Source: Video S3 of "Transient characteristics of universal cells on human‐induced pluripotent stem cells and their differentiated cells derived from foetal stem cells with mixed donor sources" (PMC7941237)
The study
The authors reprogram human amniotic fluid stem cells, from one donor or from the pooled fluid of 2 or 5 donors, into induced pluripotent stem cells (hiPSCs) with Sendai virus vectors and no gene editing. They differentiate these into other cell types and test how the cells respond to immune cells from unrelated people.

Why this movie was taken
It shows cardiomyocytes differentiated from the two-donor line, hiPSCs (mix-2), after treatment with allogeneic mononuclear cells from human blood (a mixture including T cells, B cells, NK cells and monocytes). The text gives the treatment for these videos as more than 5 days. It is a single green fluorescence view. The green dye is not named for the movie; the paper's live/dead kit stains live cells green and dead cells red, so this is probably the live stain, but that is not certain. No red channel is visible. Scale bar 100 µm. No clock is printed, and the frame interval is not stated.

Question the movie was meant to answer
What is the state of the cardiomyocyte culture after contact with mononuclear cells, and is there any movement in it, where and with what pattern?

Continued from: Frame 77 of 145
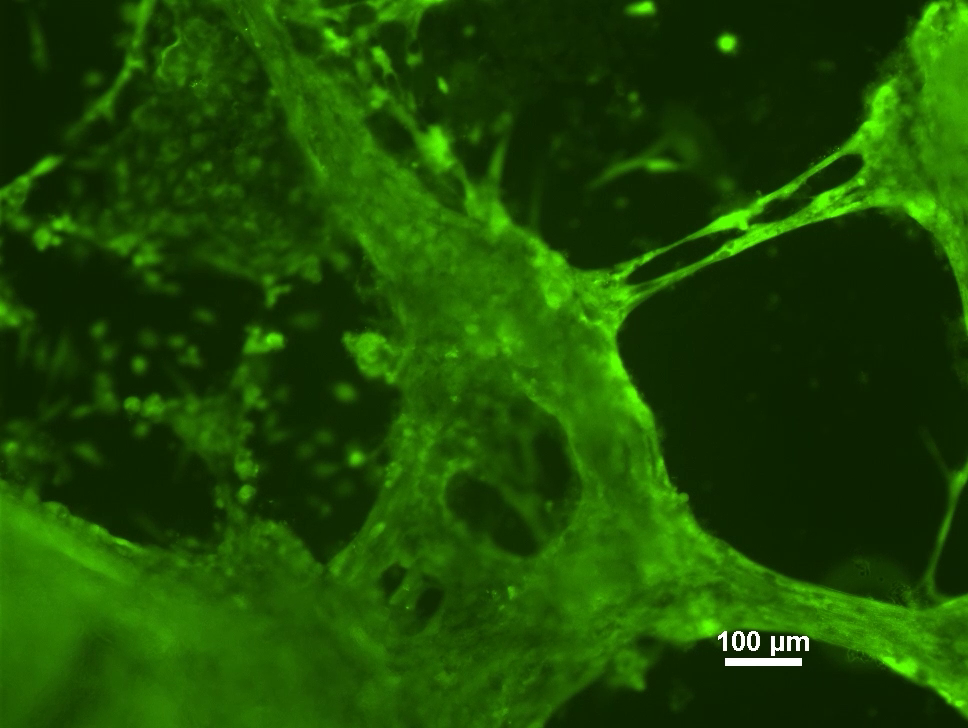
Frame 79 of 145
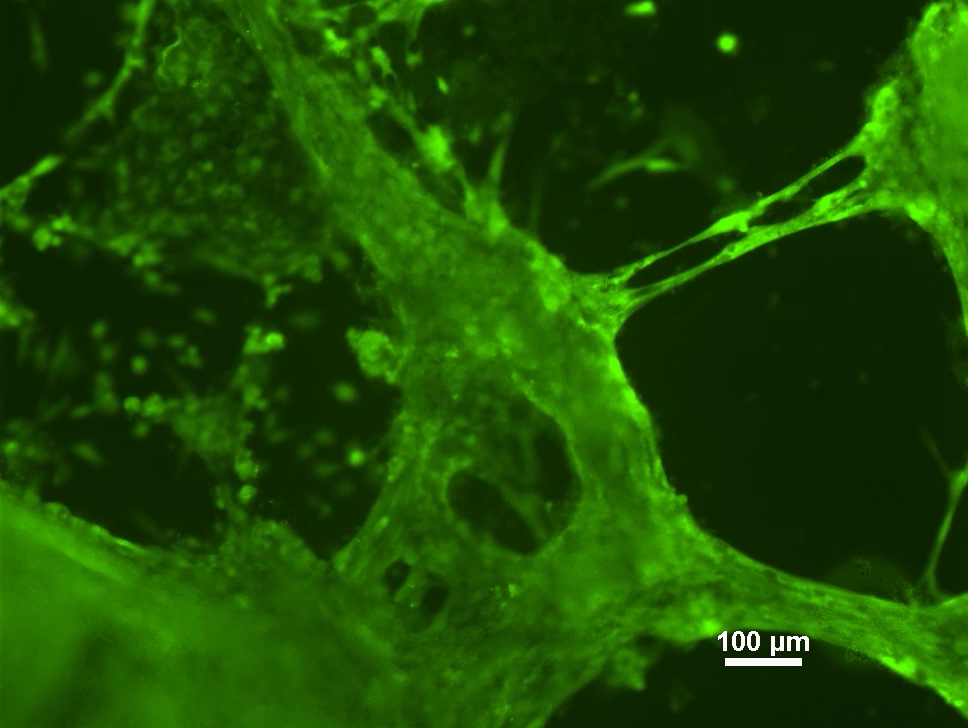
The cord is contracting a third time, so this is now a repeating beat. The pull begins in frame 78 and is nearly full in frame 79: the small openings on the far flank have moved inward by about 7 µm, the strand root about 5 µm along the cord toward the base, and the gap-facing edge and rounded clump about 3 µm each. Nearby loose cells stay put, so the tissue itself is shortening.

This pull comes about 26 frames after the second, against roughly 30 between the first two and slightly before the low 80s I predicted. The rhythm is therefore roughly regular, with perhaps some beat-to-beat variation, which is also measured in other hiPSC cardiomyocyte cultures (PMC6773847). Pacemaker-like cells are probably reaching threshold repeatedly and recruiting the same coupled neighbours, although external pacing is not excluded.

The neighbouring mass moves its end of the strands by about 4 µm, sideways and slightly away from the cord. Both ends start within the same frame, which again suggests active shortening at both, but the order cannot be resolved. The strands hold under the load.

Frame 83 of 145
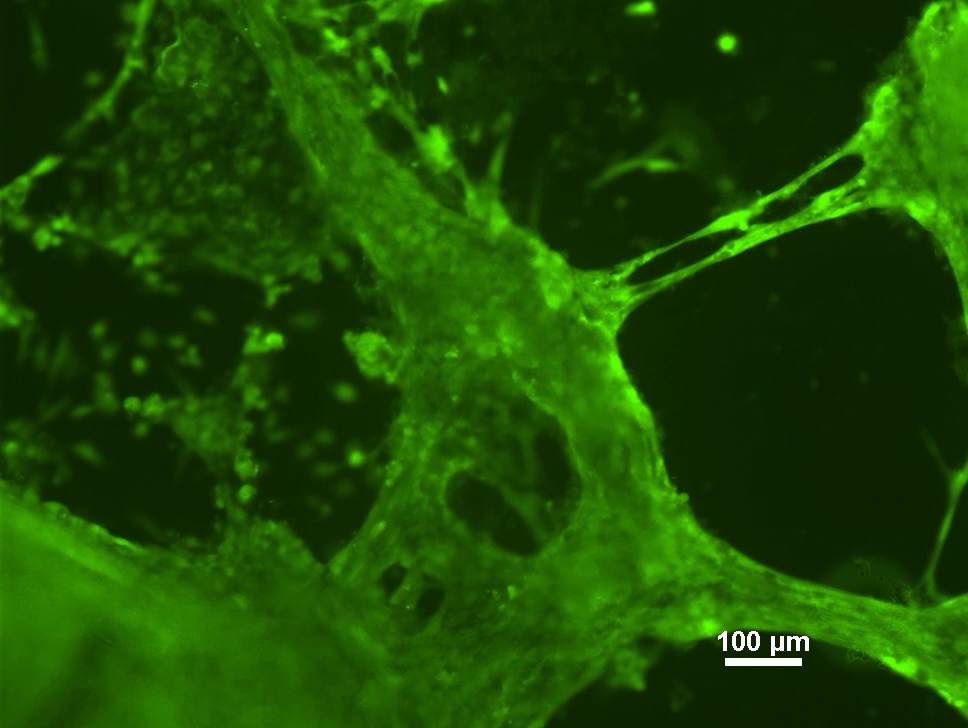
The cord is relaxing from its third contraction, so the whole shortening-recoil cycle now repeats, not just the pull. It stays mostly drawn in through frame 81, but one of these frames repeats the one before, so this is no longer a hold than in the earlier beats. The small openings, the rounded clump and the notch where the cord meets its thick base then move back outward, mostly in the next frame. The gap-facing edge and strand root recover nearly their whole displacement of about 3 and 5 µm as well. Nearby loose cells stay put.

Quick release after a brief pull fits calcium being lowered rapidly by SERCA and sodium-calcium exchange, letting cross-bridges detach and stretched elastic elements recoil. The cord's parts relax nearly together, but the neighbouring mass is later: in frame 82 the cord has mostly released while the mass still holds most of its displacement at the far end of the strands, and it lets go in frame 83. The same order followed the first two beats, so the lag is probably real and may reflect a longer twitch there or slightly later activation.

The strands and attachments survive a third load without visible tearing, so this region keeps its contractile function after the treatment.

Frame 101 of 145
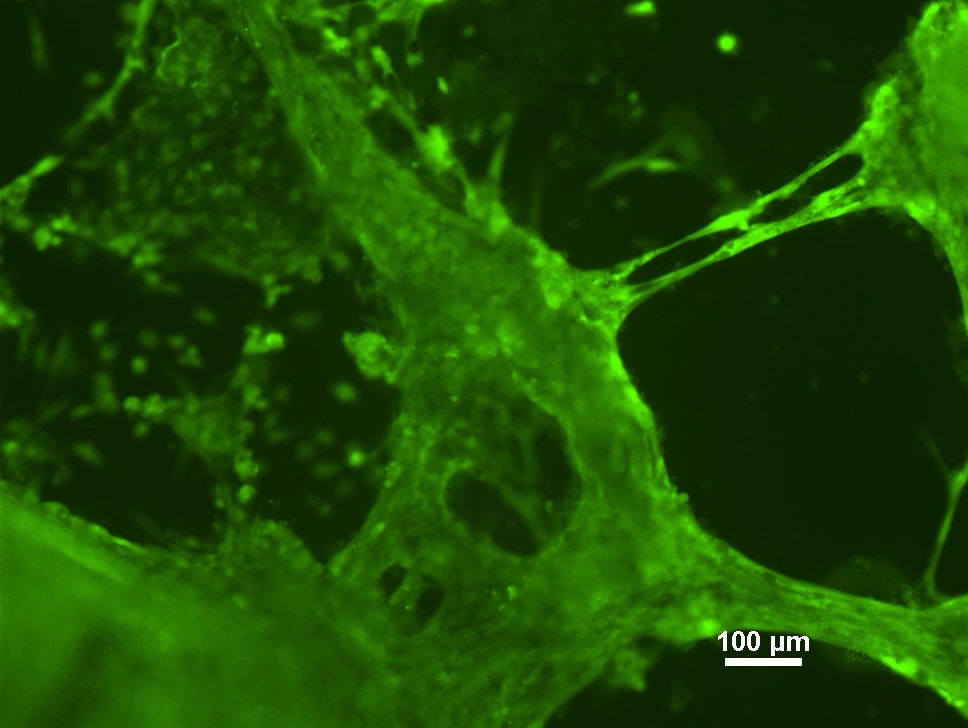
The cardiomyocyte tissue has returned to rest after its third contraction. The rounded clump and small openings on the cord's far flank, the strand root and the neighbouring mass hold their relaxed positions for about eighteen frames, and no extra or partial twitch interrupts the pause. The gap-facing edge moves no further outward, so that side had essentially finished its recoil by frame 83, as it did after the second beat.

The same rest has now followed all three twitches, which fits cells that repolarise fully and clear their calcium before pacemaker-like cells reach threshold again, though neither voltage nor calcium is measured. Stray early beats would have suggested unstable excitation, but three cycles are too few to exclude it. With intervals of roughly 30 and 26 frames so far, a fourth contraction should begin around frames 105 to 109. The strands and stain are unchanged, and no cell visibly detaches.

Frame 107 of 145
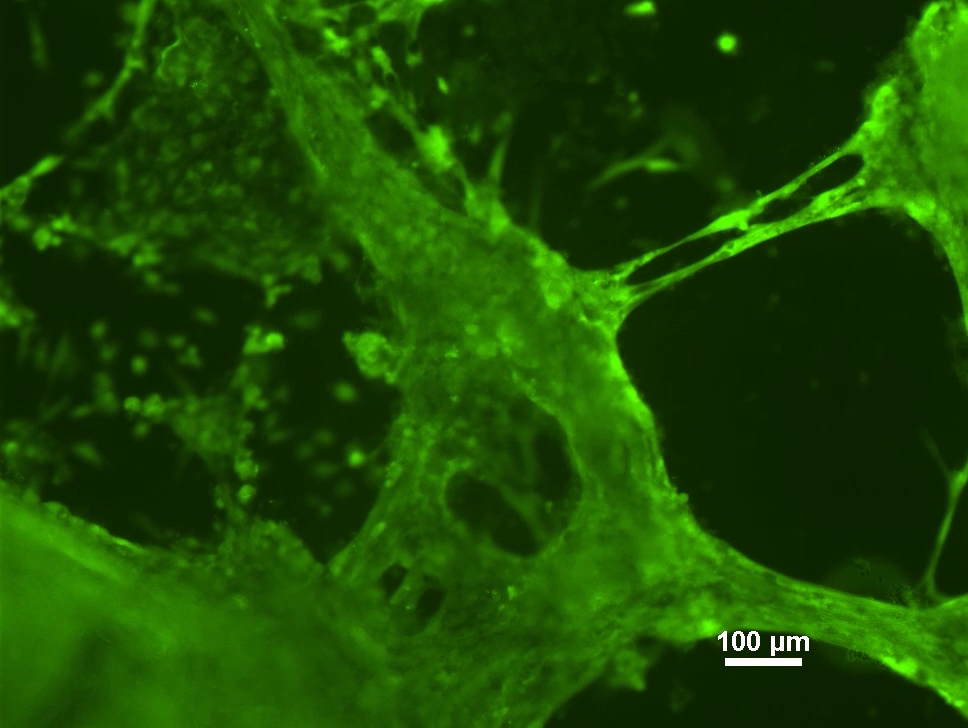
The cardiomyocyte tissue has kept its rest phase until the last frame, where a fourth contraction may just be beginning. The small openings near the cord's base shift inward and the strand root slides toward the base, each by only 0.4 to 0.5 µm. These are the same parts and directions as in the earlier beats, and the shift matches the faint pulls that came just before the first two. The gap-facing edge and the neighbouring mass have hardly moved.

About 29 frames have now passed since the third contraction began. This pause has therefore outlasted the roughly 26-frame second interval while remaining within the roughly 30-frame first one, so the cycle length probably varies by a few frames from beat to beat. Such variation would fit pacemaker-like cells reaching threshold at slightly different times, and would be less expected from strictly regular external pacing, though onsets read to the nearest frame or two cannot settle this. A full pull by about frame 109 would keep the rhythm within the range seen so far. The strands, attachments and stain are unchanged.

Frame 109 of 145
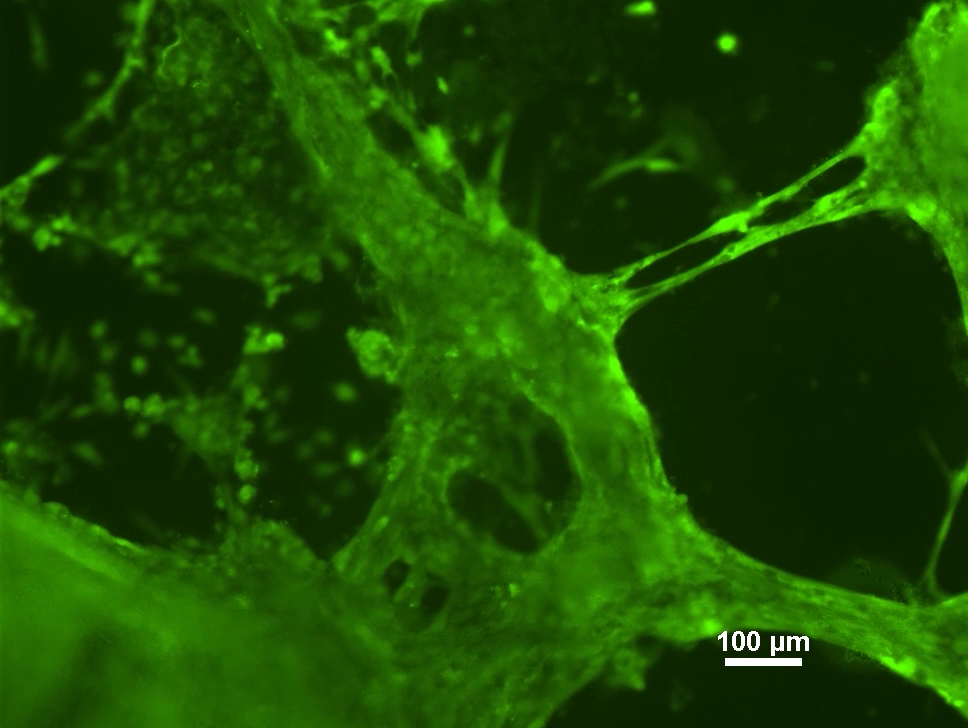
The cord is in its fourth contraction, which began about 30 frames after the third and within my predicted window. Most of the pull comes in frame 108 and it is full by frame 109: the small openings move inward by about 7 µm, the notch at the cord's base and the strand root by nearly 6 µm, and the gap-facing edge and the far-flank clump by about 3.5 µm each. Loose cells stay put.

The neighbouring mass moves its end of the strands by about 4 µm, starting in the same frame. That movement is mostly sideways, with about 1 µm directed away from the cord, while the strand root retreats nearly 4 µm along the strand line, so the strands lengthen by about 5 µm, roughly 1%. The thickened cell body midway along them is swept sideways by about 3 µm with the strands. Because a passive anchor would be dragged toward the cord, both tissues are probably shortening actively and stretching the strands between them. Neither end clearly leads. Electrical conduction through the strands is a guess; shared coupling elsewhere or a common stimulus would also fit.

Intervals of roughly 30, 26 and 30 frames support a recurrent, slightly variable beat, most simply from pacemaker-like cardiomyocytes.

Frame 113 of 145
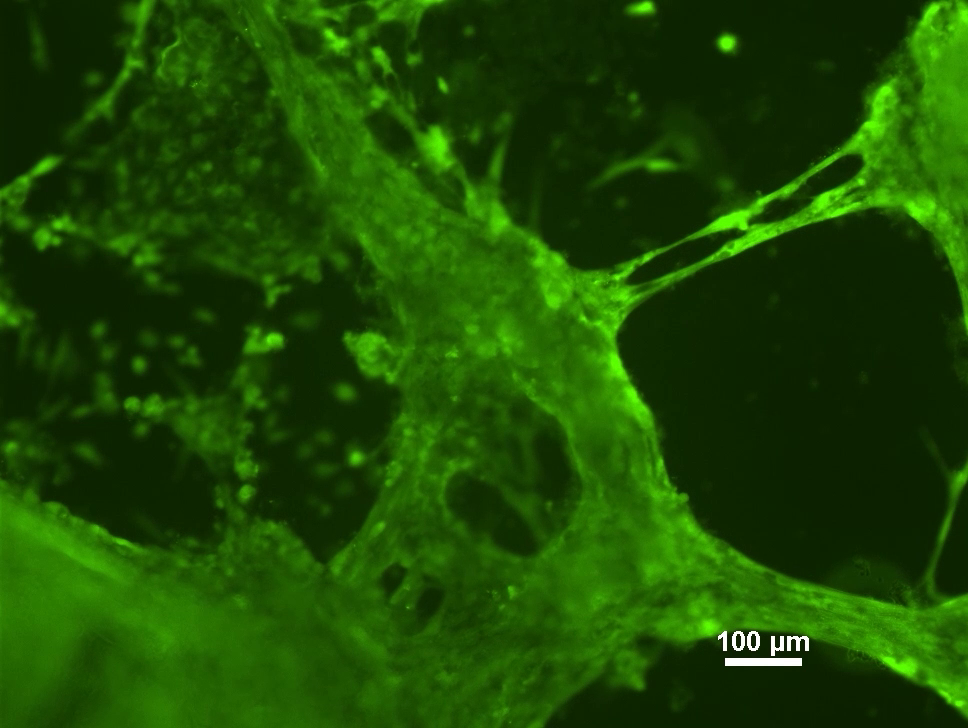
The cord is relaxing from its fourth contraction, completing another shortening-recoil cycle. The small openings, the notch at the cord's base and the far-flank clump move back outward by roughly 3 to 6 µm, mostly around frames 110 to 112, and then nearly hold. The gap-facing edge returns by about 3 µm and the strand root by nearly 6 µm, so the whole cord recovers its length. Loose cells stay put.

The neighbouring mass stays drawn back through frame 111, when the cord is already about half released, and its rim at the far end of the strands then eases back by about 4 µm. Its recoil comes about a frame after the cord's, as in each earlier beat. A small activation delay could cause this, as could longer-lasting calcium in the thicker tissue; neither is measured, and the lag is near the frame limit.

The thickened cell body midway along the strands swings back sideways by about 3 µm, between the timing of the two ends, as expected of passive strands carried by two active tissues. They remain intact, so contraction and relaxation are still reproducible after the treatment.

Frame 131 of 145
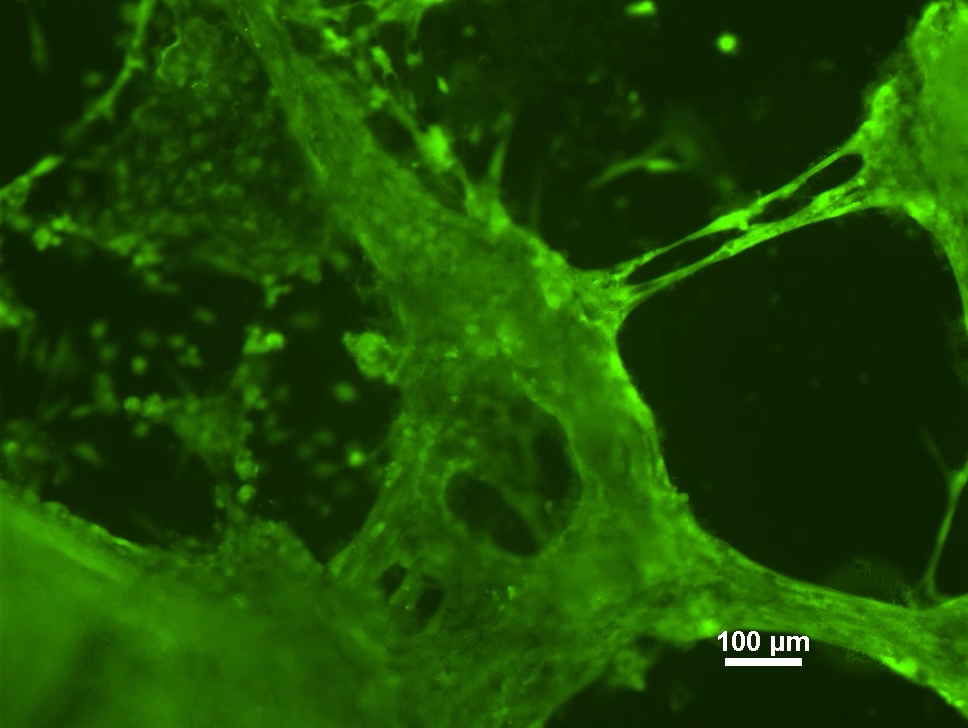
The cardiomyocyte tissue is back at rest after its fourth contraction. The gap-facing edge, the strand root, the far-flank clump and openings, and the neighbouring mass hold their relaxed positions for about eighteen frames, with no early or partial twitch. The neighbouring mass makes no further return after frame 113, so its recoil was essentially over by then. Any lag behind the cord is therefore limited to a frame or so, and both tissues share the same long pause.

All four twitches have now been followed by an uninterrupted rest, as expected if the cells clear calcium and detach cross-bridges well before pacemaker-like cells next reach threshold, though neither is measured. Only about 22 frames have passed since the fourth onset. With intervals of 26 to 30 frames, a fifth beat should begin around frames 135 to 139. The strands stay intact and the cells stained, with no visible rounding up or detachment.

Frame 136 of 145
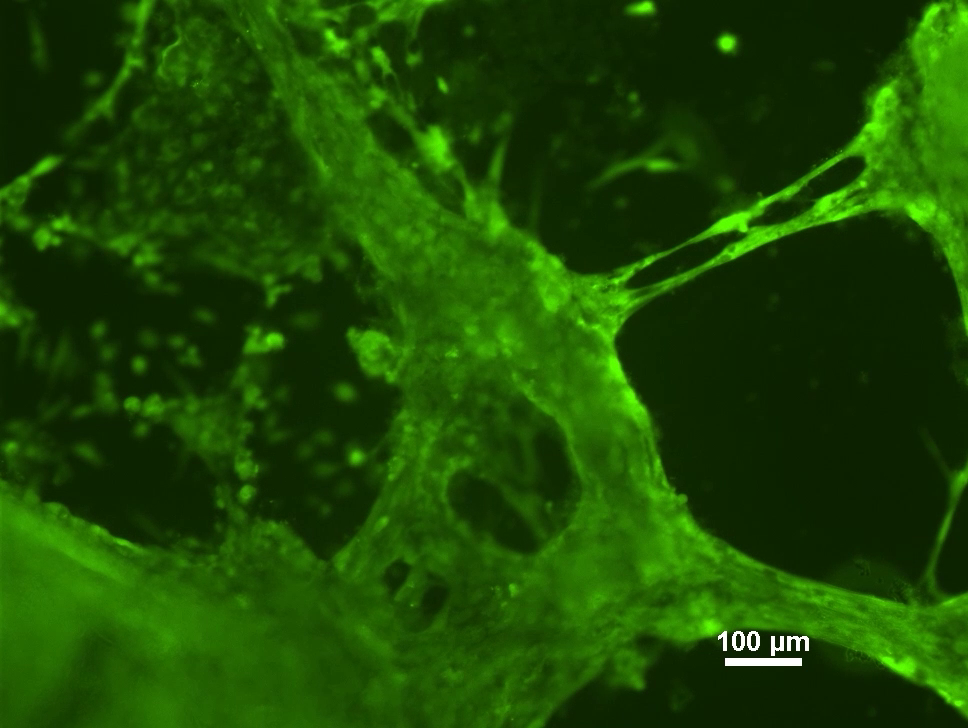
The cord is in its fifth contraction, which began about 27 frames after the fourth and inside the predicted window. The tissue holds its resting shape through frame 134, most of the pull comes in frame 135, and frame 136 shows it at full size. The small openings have moved inward by about 7 µm, the notch at the cord's base and the strand root by nearly 6 µm, and the gap-facing edge and far-flank clump by about 3.5 µm each. Loose cells stay put.

Onsets are now separated by roughly 30, 26, 30 and 27 frames, so the beat recurs with modest variation and no visible slowing, and each pull has nearly the same size. That fits pacemaker-like cardiomyocytes repeatedly reaching threshold and recruiting the same coupled neighbours, although external pacing is not excluded. The neighbouring mass moves its end of the strands by about 4 µm, starting in the same frame as the cord, so any lag at this end is not seen in the onset.

The strands take up this fifth load intact, and the cells remain attached and stained, so contraction in this region is sustained across the recording.

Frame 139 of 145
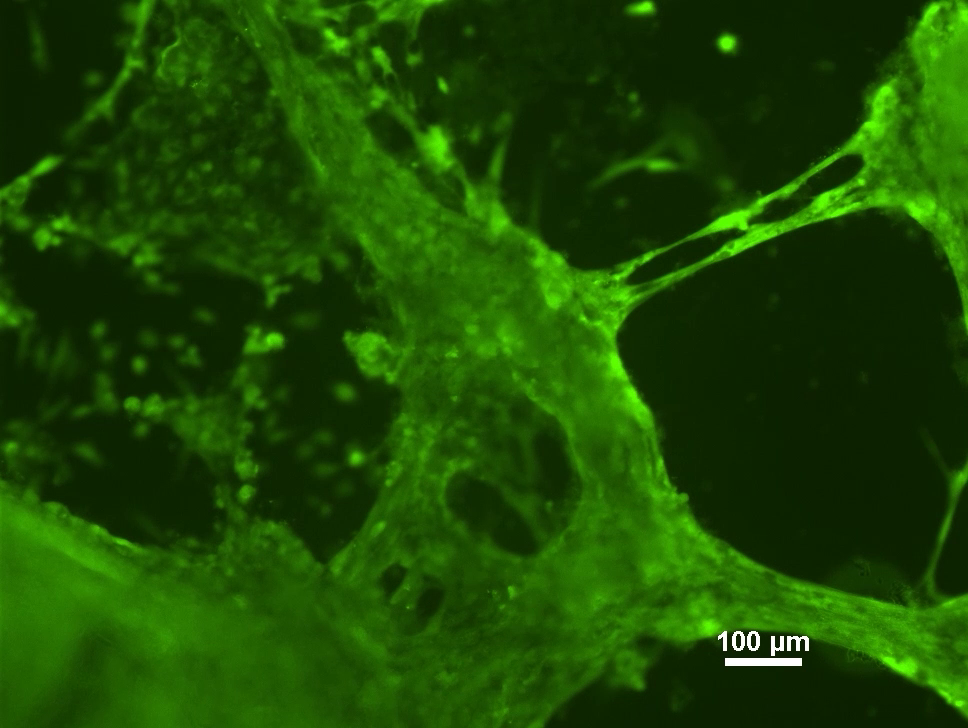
The cord is already relaxing from its fifth contraction. In frame 137 the small openings and the notch at the cord's base have given back more than a third of their inward movement, and by frame 138 most of the roughly 6 to 7 µm is recovered. The strand root returns by more than 5 µm and the gap-facing edge and far-flank clump by about 3 µm each, so the whole cord lengthens again, as in earlier beats.

Calcium is probably falling below the level that sustains cross-bridge cycling, so the stretched elastic elements restore length. The neighbouring mass again lags by about a frame: in frame 137 it still holds its end of the strands at the full displacement of about 4 µm, is about half released in frame 138, and is nearly back in frame 139. The lag has followed every beat, so it is unlikely to be chance, though a longer twitch there and later activation remain equally possible.

The contraction was brief again, and the strands remain intact. The twitch therefore shows no obvious weakening or slowing over five beats, although so short a recording cannot rule out immune effects that build up over hours or days.

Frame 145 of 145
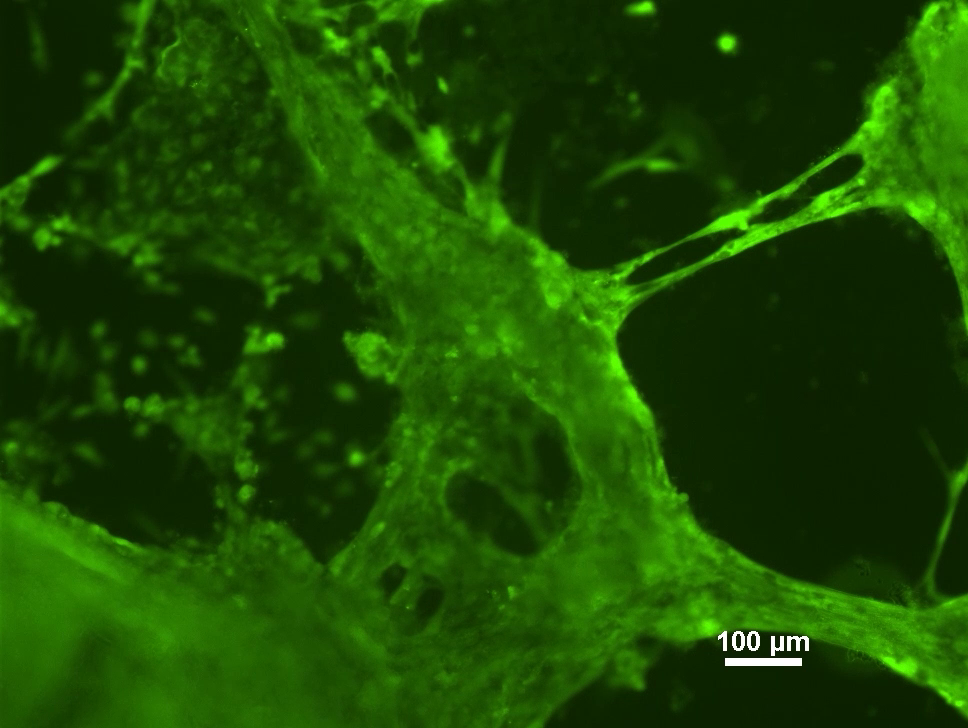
The cardiomyocyte tissue has settled back to rest after its fifth contraction. The cord's gap-facing edge, the strand root, the far-flank clump and openings, and the neighbouring mass hold their positions through the last frame. The mass makes no clear further return along the strands, so both tissues had essentially finished recoiling by about frame 139. Any lag between them therefore stays within a frame or so.

Calcium is probably low again and cross-bridges mostly detached, with the next beat expected well after the recording ends. Five brief twitches, 26 to 30 frames apart, show recurrent and nearly synchronous contraction in the cord and the adjoining mass. Excitation, calcium release and sarcomere shortening probably still work there after the mononuclear-cell treatment. The strands stay intact and no stained cell visibly detaches or bursts. Without an untreated comparison or a dead-cell signal, this shows preserved function in this region, but not an absence of immune damage.

